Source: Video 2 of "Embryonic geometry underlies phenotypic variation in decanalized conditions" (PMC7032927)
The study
The authors change the shape of Drosophila embryos and ask how embryo geometry relates to anterior-posterior patterning. They knock down the atypical cadherin Fat2 in the somatic follicle cells of the mother's egg chamber (traffic jam>Gal4 driving fat2 RNAi), which gives shorter, rounder eggs; the embryos themselves remain genetically intact.

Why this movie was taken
To follow late development in live fat2RNAi embryos of different length. Both embryos express en>mCD8::GFP (green), a membrane GFP driven in the engrailed pattern; Engrailed marks the posterior boundary of each body segment. Two embryos are stacked: top, embryonic length below 400 µm (labelled 374 µm); bottom, above 400 µm (labelled 412 µm). Confocal imaging, from germband retraction to dorsal closure stages. Magenta arrows, numbers and a dashed box are annotations added by the authors. Frame interval, total duration and orientation are not stated; there is no clock or separate scale bar.

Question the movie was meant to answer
How do the engrailed-expressing stripes and the surrounding tissue develop over these stages in embryos of the two lengths?

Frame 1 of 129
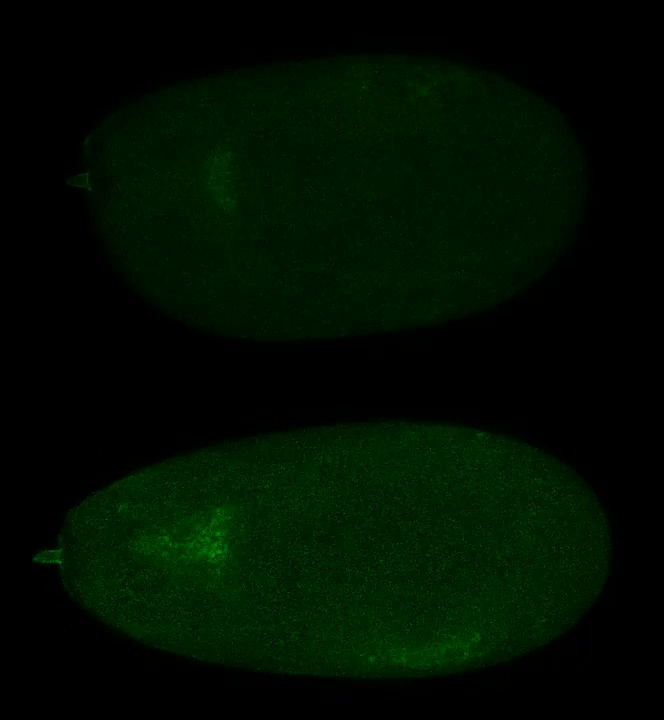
These are two *Drosophila* embryos of normal genotype, enclosed in eggs whose shape was set by the mother. Follicle cells normally use Fat2 to coordinate their migration around the egg chamber, which helps elongate the egg, and knocking it down leaves the egg short and round. The micropyle, the small cone through which sperm enter, marks the anterior pole of each embryo.

Inside, maternal gradients, gap genes and pair-rule genes normally subdivide the ectoderm until engrailed switches on in the posterior cells of each segment. These cells signal through Hedgehog to their neighbours and help position the segment boundaries. Later the germband retracts, and the lateral epidermis closes over the amnioserosa, bringing left and right stripes together. The movie asks whether this body plan fits properly into 374 µm as well as it does into 412 µm.

At this point no segment reports engrailed clearly. Both embryos have a patch near the midline in the anterior third, and a fainter patch along one flank toward the posterior; both are stronger in the longer embryo. The anterior patch could be head tissue, the tail end of a fully extended germband, which normally lies just behind the head, or yolk showing through thin amnioserosa. The absence of a regular stripe series need not mean that segments are missing, since membrane GFP accumulates only after engrailed turns on.

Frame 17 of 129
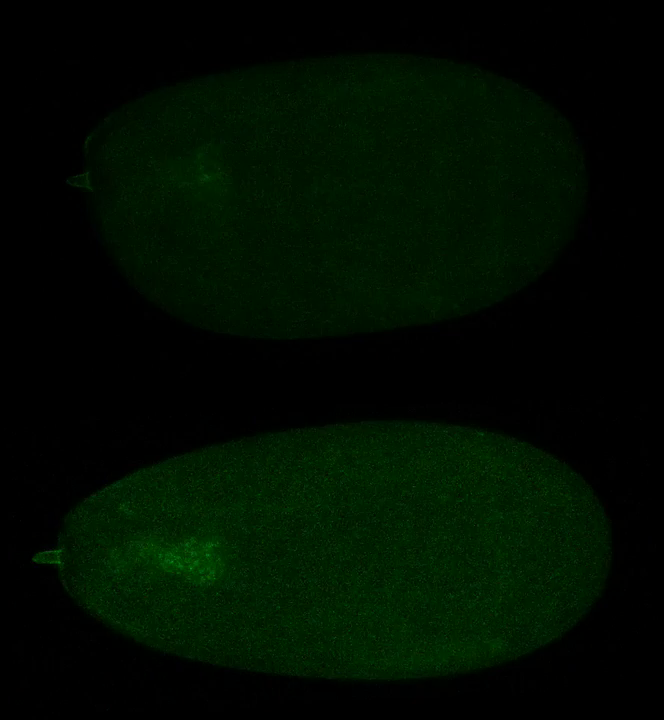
Neither embryo has visibly begun germband retraction, and at most a trace of a posterior stripe is emerging from the background as the interval ends. In the longer embryo the anterior patch is a cohesive, granular group that changes outline and shifts slightly toward one flank, while its posterior edge holds nearly the same place along the body axis. That suggests local cell rearrangement or a small roll of the embryo. In the shorter embryo the equivalent patch stays faint.

The flank patches fade early in both embryos, leaving at most a trace in the longer one. Such rapid loss of membrane GFP probably reflects tissue moving out of view, since the protein should outlast any brief drop in engrailed expression.

The anterior patch does not brighten, although a reporter that is just coming on should accumulate. It may therefore not report engrailed at all: yolk and amnioserosa have their own fluorescence, and in other work that signal marks the dorsal gap (PMC5359570). Head or tail tissue remains possible.

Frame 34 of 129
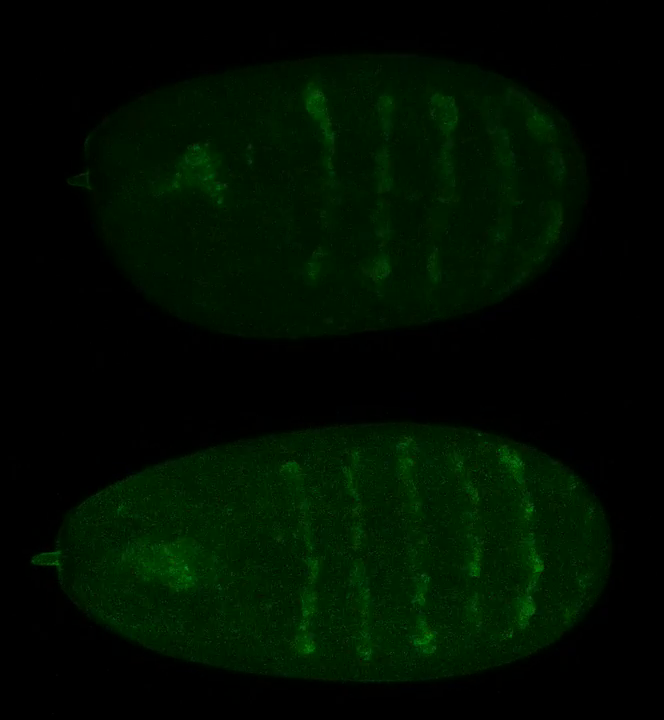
Posterior-compartment cells are now accumulating the en>mCD8::GFP reporter, revealing the segmental pattern while the germband is just starting to retract. The stripes brighten as they drift tailward: the first one detected travels about 43 µm in the shorter embryo and 22 µm in the longer, so the shorter embryo is already moving faster. Since the stripes appear in tissue that was already in view, GFP build-up rather than arrival explains their emergence. The signal trails engrailed because Gal4 must be made first, followed by GFP.

In both embryos the stripe nearest the posterior pole is detectable first, followed by those nearer the head, with uneven strength along each stripe. Differences in Gal4 output or tissue depth could cause this.

The longer embryo shows five clear stripes and a faint sixth near the posterior pole; the shorter shows five. Stripe spacing averages about 42 µm in the shorter embryo and 40 µm in the longer, so its segments have not visibly shrunk to fit. A missing segment cannot be inferred, since an extended germband folds around the posterior pole.

The anterior patch brightens in the shorter embryo and becomes more diffuse in the longer one. In the longer embryo its rear edge creeps headward while the stripes move the other way, so it is not being carried by the germband, which makes tail tissue less likely.

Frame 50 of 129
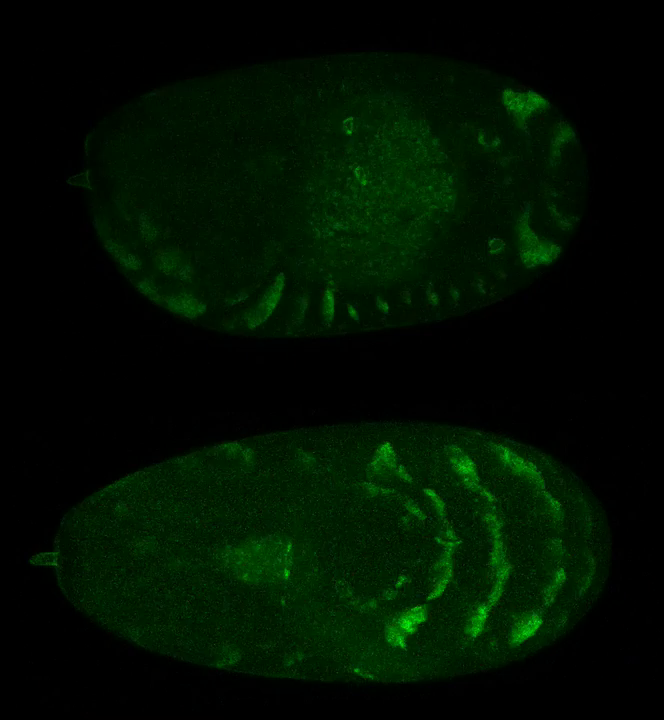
Germband retraction, slow until now, becomes fast in both embryos, the shorter first. Its stripes bow and sweep toward the posterior pole, leaving bright lateral patches flanking the tail. The longer embryo follows later and is mid-retraction, with its leading stripes bent into arcs. Known drivers include germband cell shape changes and pulling by the amnioserosa; neither is resolved here.

The stripes stay separate as they move, so segmental order survives the folding back. On the extended germband that order is reversed: the stripes nearest the head are the most posterior segments.

The anterior patch now travels backward, arguing against head tissue. In the longer embryo it keeps pace with the leading stripe, turns evenly granular and gains a row of GFP-positive cells along its rear edge. It is probably yolk seen through amnioserosa in the gap opening ahead of the retreating germband. In the shorter embryo the patch stays separate from the newly exposed granular area behind it and fades, so its identity is less certain.

That granular mid-dorsal area in the shorter embryo is probably also yolk beneath amnioserosa. A row of reporter-positive patches emerges along one flank only, suggesting tilt, and may not represent one per segment. The earlier start could reflect slightly older age rather than length.

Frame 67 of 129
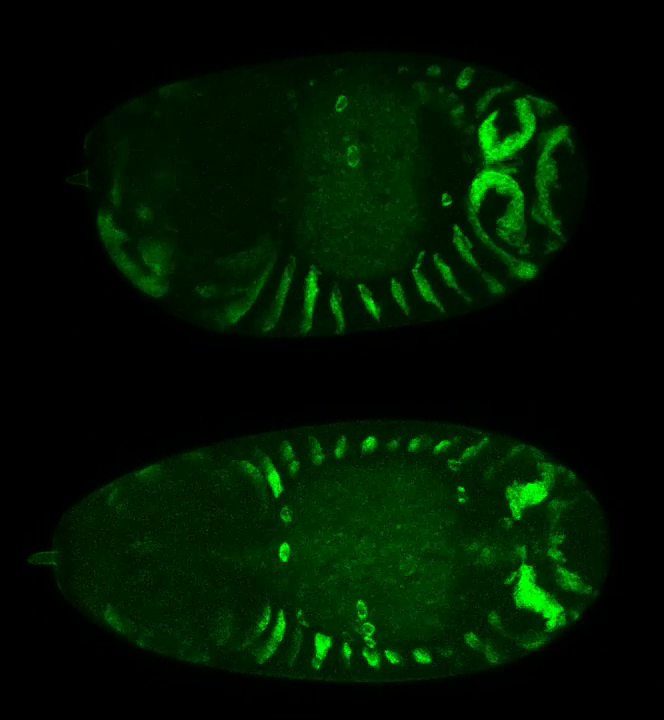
The longer embryo completes most of its germband retraction early in this interval, then slows. Its arcs compact into bright patches flanking the tail, and regularly spaced segmental patches emerge along both flanks around exposed yolk and amnioserosa. Isolated GFP-outlined cells there barely shift, so they are probably amnioserosa cells with stray Gal4 activity rather than migrating hemocytes. The anterior patch merges with the newly exposed yolk, which matches it in brightness and texture, and then fades; the cells along its rear edge stay behind at the front margin of the amnioserosa. This supports reading it as yolk in the dorsal gap.

The shorter embryo remains ahead. Its tail patches converge, meet near the dorsal midline, then open into paired curved bands. These are probably A8 engrailed cells, known from other work to rearrange around the developing posterior spiracles. The embryo also rolls one way and back: around frame 55 one flank's row of patches sinks from view as the opposite row appears, and then the first row returns. About ten stripes on that flank end up much longer, more than the roll alone seems to explain, consistent with epidermal spreading before or during early dorsal closure.

Both embryos display a comparable, ordered segment series, although hidden ends prevent a full count.

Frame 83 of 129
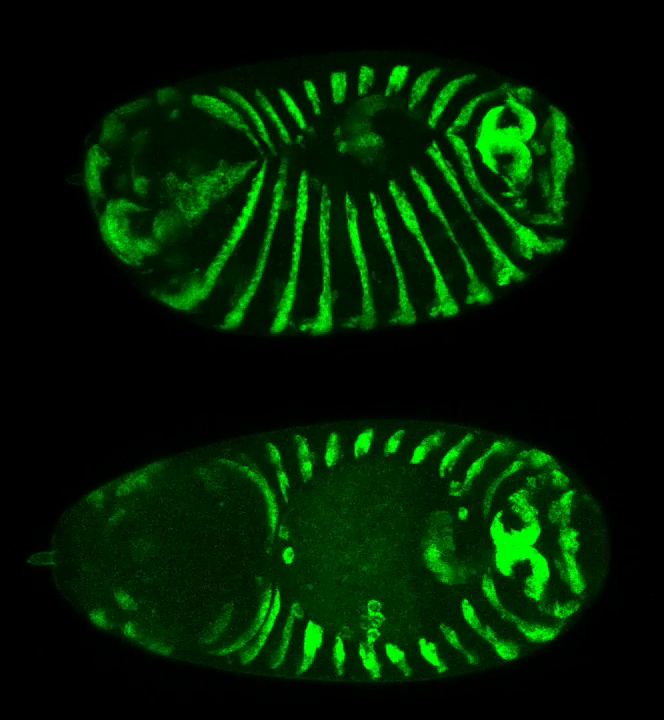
The shorter embryo is now well into dorsal closure. Its flanks' epidermal stripes lengthen toward each other, fastest in the second half of the interval, and converge at both ends of a shrinking eye-shaped opening. In other work, amnioserosa contraction, a leading-edge actomyosin cable and zippering drive this; none is labelled here. Isolated GFP-positive cells in the opening draw together as it narrows, supporting amnioserosa identity, and the yolk signal disappears, probably as midgut encloses it.

The longer embryo repeats earlier steps of the shorter: its tail patches meet at the midline, while its stripes extend modestly around a still-wide opening. Both show about ten trunk stripes, the number expected for T1–A7, so shortness has not visibly removed segments.

In each embryo a blurred, curved structure advances forward beneath the surface from the tail side. It is probably hindgut, which expresses engrailed. The mottled wedge ahead of the shorter embryo's closure is perhaps dorsal ridge tissue preparing for head involution.

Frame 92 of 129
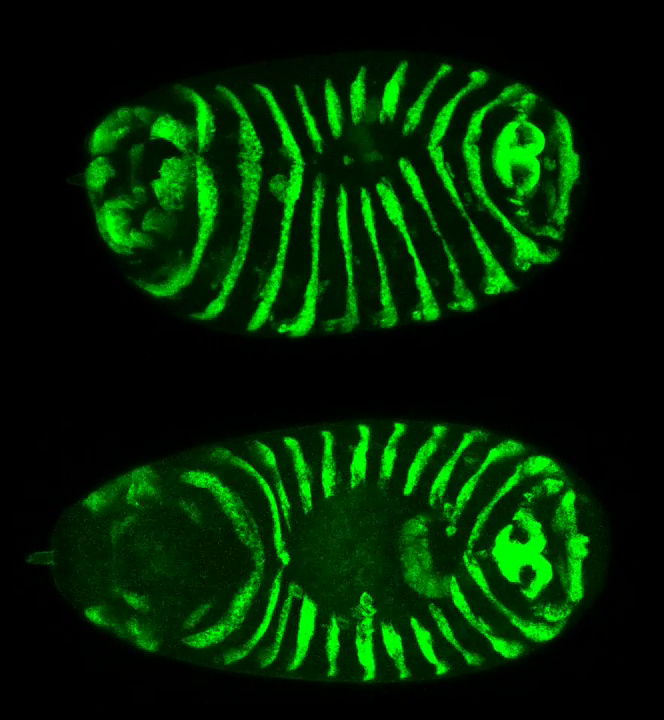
The shorter embryo is sealing its back and starting head involution. Opposing engrailed cells at the front meet at the midline, so three separate stripe pairs become continuous bands across the back with no obvious offset. In other work, leading-edge filopodia let matching compartments find each other; they are not resolved here. The posterior bands are already joined, and the remaining opening shrinks as the mid-trunk stripes extend.

Closure is gradual at first. In the second half the anterior bands shift rapidly headward, dorsal parts more than lateral ends, while the mottled wedge compacts into lobes ahead of them. This suits dorsal epidermis folding over the head and strengthens the dorsal ridge interpretation. The rounded GFP-positive patch emerging behind the second joined band remains unidentified.

The longer embryo lengthens its flank stripes and joins bands at both ends of a still-wide opening, moving its frontmost arc forward. It follows the same order, later, so the difference still looks like timing rather than patterning.

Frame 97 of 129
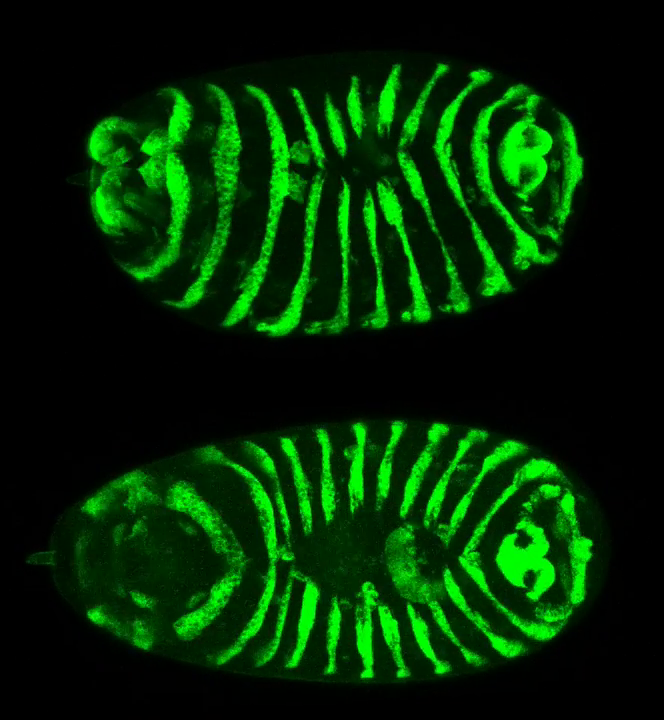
The shorter embryo is now coupling the last of dorsal closure to head involution. One more engrailed stripe pair meets at each end of the opening, still partner to partner, leaving about three pairs apart. The three front bands slide headward while posterior bands barely move, so this is regional movement of the dorsal epidermis, not a whole-embryo shift. Ahead of them, the paired lobes converge on the midline against the first band, as expected if dorsal ridge tissue is being drawn over the head.

The unidentified patch behind the second band does not travel with the skin. The third band passes over it, and two patches then appear behind that band, one on either side of the midline. They are therefore probably paired internal tissue beneath the epidermis, perhaps moving slightly tailward.

In the longer embryo, the frontmost arc also moves forward, its halves thickening and angling at the midline, while the opening narrows modestly. The deep crescent, probably hindgut, advances under the amnioserosa. It appears to be entering the same sequence, still behind.

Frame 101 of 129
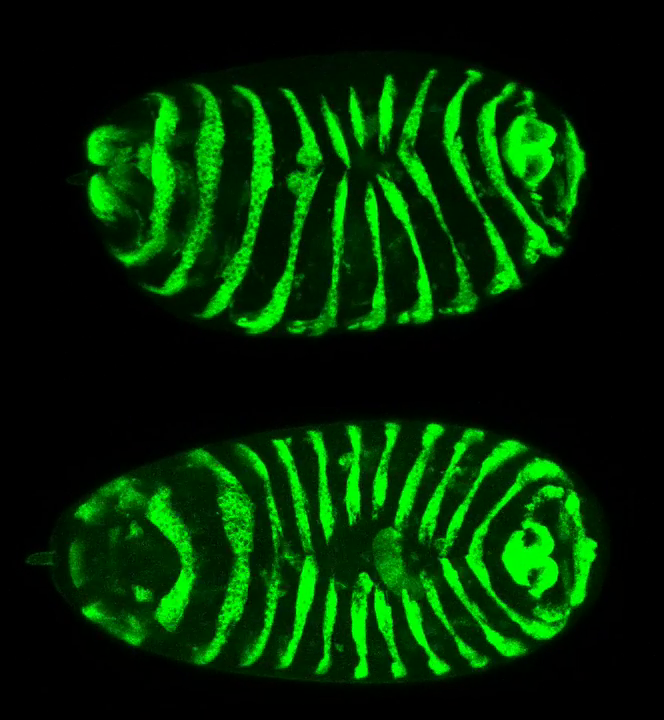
Both embryos are now zippering and involuting together, and the longer one has clearly entered the rapid phase its shorter sibling went through earlier. Its frontmost arc slides steadily headward, with the midline travelling about three times farther than the lateral ends, so the backward-pointing V flattens. This arc stops short of the flanks and leads the trunk stripes, so it is probably the dorsal ridge, the counterpart of the shorter embryo's mottled lobes; in other work the ridge and the segments behind it fuse at the midline and move over the head together (PMC5359570). The first trunk band follows and widens, showing its cell outlines, probably as epidermal cells relax or stretch after fusion. Small paired clusters ahead of the arc drift headward and inward, as eye-antennal disc precursors do in that study. Another stripe pair meets or nearly meets at each end of the narrowing opening, and the presumed hindgut advances a little beneath the closing flanks.

In the shorter embryo, the fifth trunk pair just touches or nearly touches at the midline, partner to partner, leaving the sixth and seventh apart. The first band loses its midline notch as the paired head lobes draw together. The fourth band now passes over the two internal patches, which barely move, strengthening the view that they lie beneath the skin.

Shared order with a lag still favours timing over a patterning difference.

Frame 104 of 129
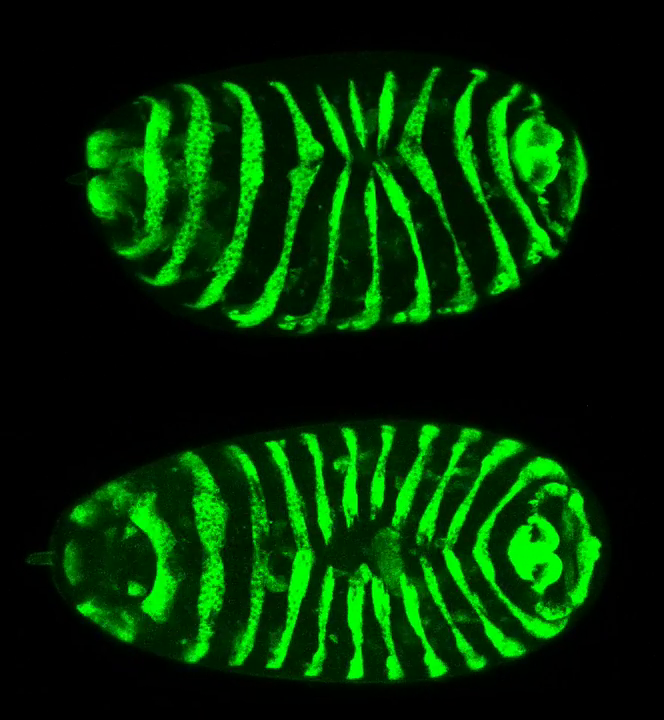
Head involution now draws on a longer stretch of epidermis in the longer embryo. At the midline the presumed dorsal ridge and the first trunk band move about equally far headward, roughly 17 and 20 µm, the second trunk band about 12 µm and the third only about 6 µm. The spacing behind the first trunk band widens from about 25 to 32 µm, so the dorsal epidermis is probably stretching between a moving front and a slower trunk. Behind the second trunk band, a GFP-positive patch near the midline becomes clearer as the skin slides forward, with a fainter one across from it. These resemble the shorter embryo's paired internal patches, suggesting shared anatomy rather than a defect of shortness, though their identity remains unknown.

In the shorter embryo the front three bands also advance and the head lobes nearly meet. The last two stripe pairs, the sixth and seventh, draw closer around a small remaining gap, with partners still facing each other. Its own internal patches blend into the fourth band, so whether they have moved is unclear.

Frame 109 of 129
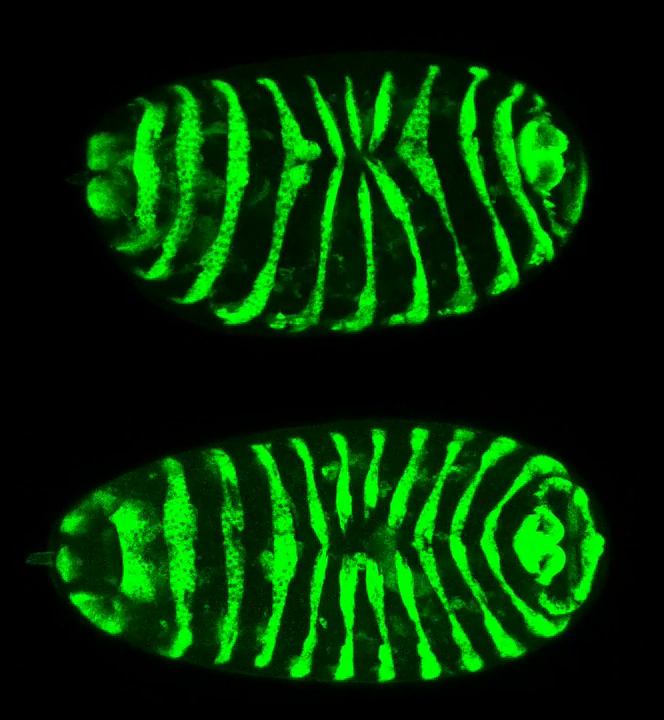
Head involution in the longer embryo is now drawing on epidermis farther back. The presumed dorsal ridge straightens and broadens as it nears the head, sliding over the small paired clusters ahead of it, which disappear beneath its front edge; eye-antennal disc precursors are pushed under the ridge in this way in other work (PMC5359570). The first two trunk bands follow. The third, which moved little before, travels about 15 µm and widens at the midline, while the fourth pair joins and moves only about 7 µm. Stretch is therefore probably spreading tailward through freshly sealed skin. The internal patch stays nearly still while the second trunk band leaves it behind and the third reaches it, as in the shorter embryo. Two neighbouring stripe tips on one flank remain bridged, possibly by crowding at the leading edge.

The shorter embryo's opening shrinks to a narrow slit, but slowly. Its seventh pair's tips come within about 7 µm, while the sixth pair's remain about 18 µm apart. The seventh tip of one flank lies almost as close to its partner's neighbour as to its partner, so final matching is unresolved. Its front bands slide only slightly, uncovering the internal patches behind the fourth.

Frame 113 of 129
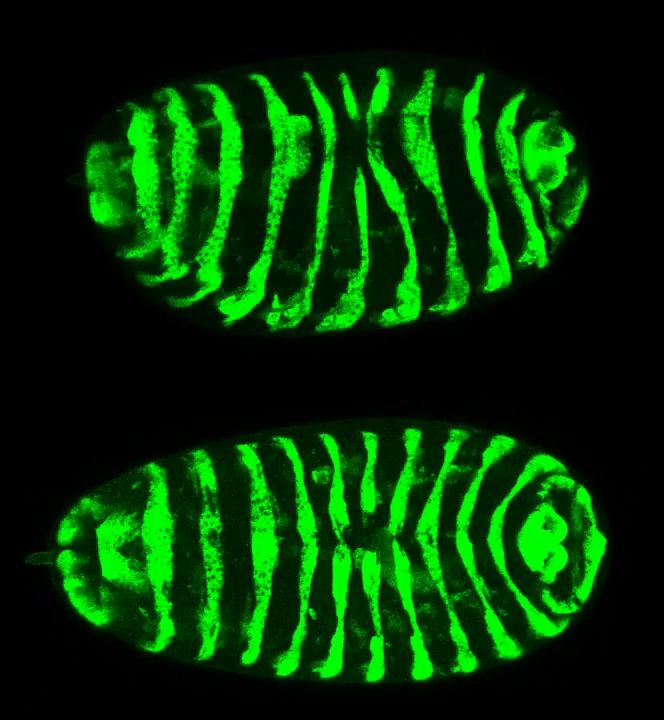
The longer embryo has nearly closed its back, overtaking its sibling. Two more stripe pairs meet partner to partner, leaving only the sixth trunk pair clearly open. As one of the two bridged tips finds its partner, its link to the neighbour thins and largely separates, so that bridge was probably transient crowding. Headward movement is steady: the third trunk band slides past the nearly stationary internal patch. The first trunk band closes on the presumed dorsal ridge, whose rear edge encloses a dark midline wedge, perhaps where tissue is starting to fold under, and the head lobes approach each other as they did in the shorter embryo.

The shorter embryo first narrows its last gap a little further, to about 16 µm between the sixth pair's tips, then shifts abruptly from one image to the next. Its midline and internal patches swing toward one flank, suggesting a roll or a muscle twitch. In the same step the sixth pair's tips come to lie more than 30 µm apart and only a thin strand links the seventh pair. Tilt changes the apparent distance, so whether the opening was really pulled wider is uncertain. In the new view each tip faces its own partner, so the ambiguous matching seen before was probably crowding.

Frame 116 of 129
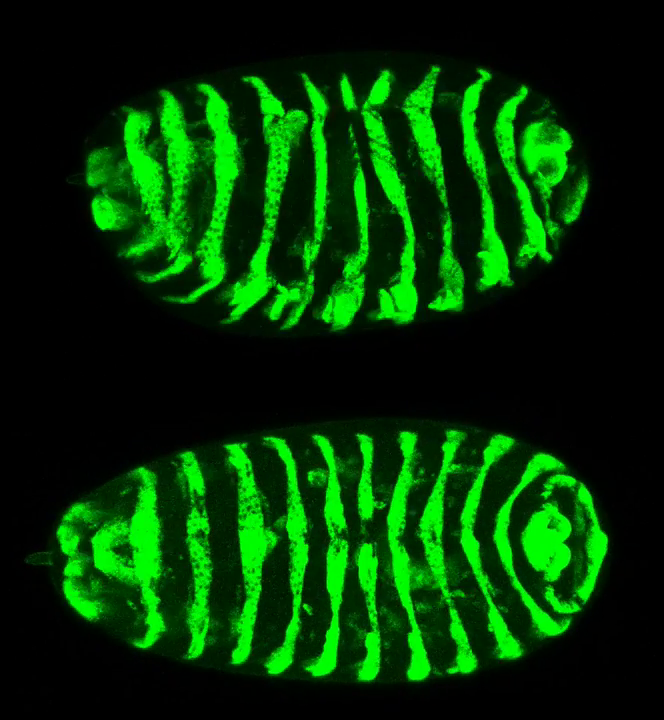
The shorter embryo is probably starting to move its body wall with its own muscles. Its dorsal midline swings back to the centre, showing both internal patches side by side, then swings further toward the same flank than before, while the tail structures hardly move. That reversal and twisting weaken a passive roll; in other work, disorganised muscle movements begin about 14–16 hours after egg laying (PMC11175612). The swing also brings bright cell clusters at the opposite flank into clearer view, so they need not be newly expressing. When the midline is centred, the sixth pair's tips are about 20 µm apart, slightly wider than before the first swing, so closure has stopped advancing. In the tilted view a faint, broken line of reporter-positive cells extends from one tip toward its partner, which may be tissue that only tilt or distortion exposes.

The longer embryo twists little and continues head involution. Its front bands slide headward while the bands behind the closing gap edge the other way, the dark midline wedge shrinks to a small oval as the first trunk band nears the presumed ridge, and the third uncovers the internal patch. Its last open pair moves closer, to within about 15 µm, still partner to partner.

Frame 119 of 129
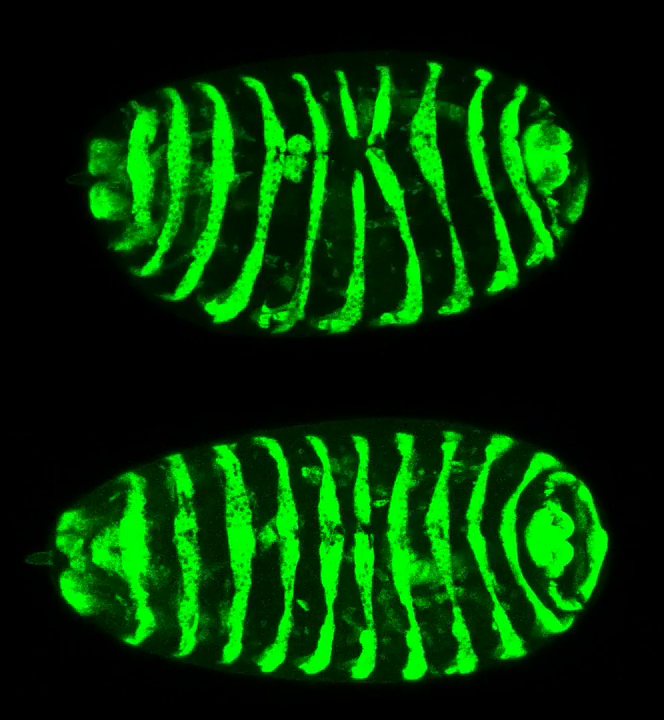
The shorter embryo swings its back toward the centre again, abruptly at first and then more slowly, while the tail hardly moves. This second reversal further favours muscle-driven twisting over a passive roll. The bright flank clusters largely leave view, confirming that tilt had exposed them. The faint cellular line in the last open pair is gone. With the midline centred, the sixth pair's tips face across about 24 µm, against 20 µm in the previous centred view, and one tip has visibly drawn back, so the opening is being pulled wider rather than zipped shut.

The longer embryo continues head involution and closure. Its front bands move headward while its posterior bands shift several micrometres tailward, so the dorsal skin is being drawn out in both directions. The first trunk band merges visually with the presumed ridge ahead as the dark midline oval almost disappears, probably by tissue folding under. The internal patch stays put as the third trunk band uncovers it and the fourth approaches. Its last open pair narrows to about 5 µm.

The sixth trunk stripe is the last to close in both embryos. Counting from T1 this is A3, which is also the last segment to fuse in normal closure (PMC6469929), more evidence of shared segmental order.

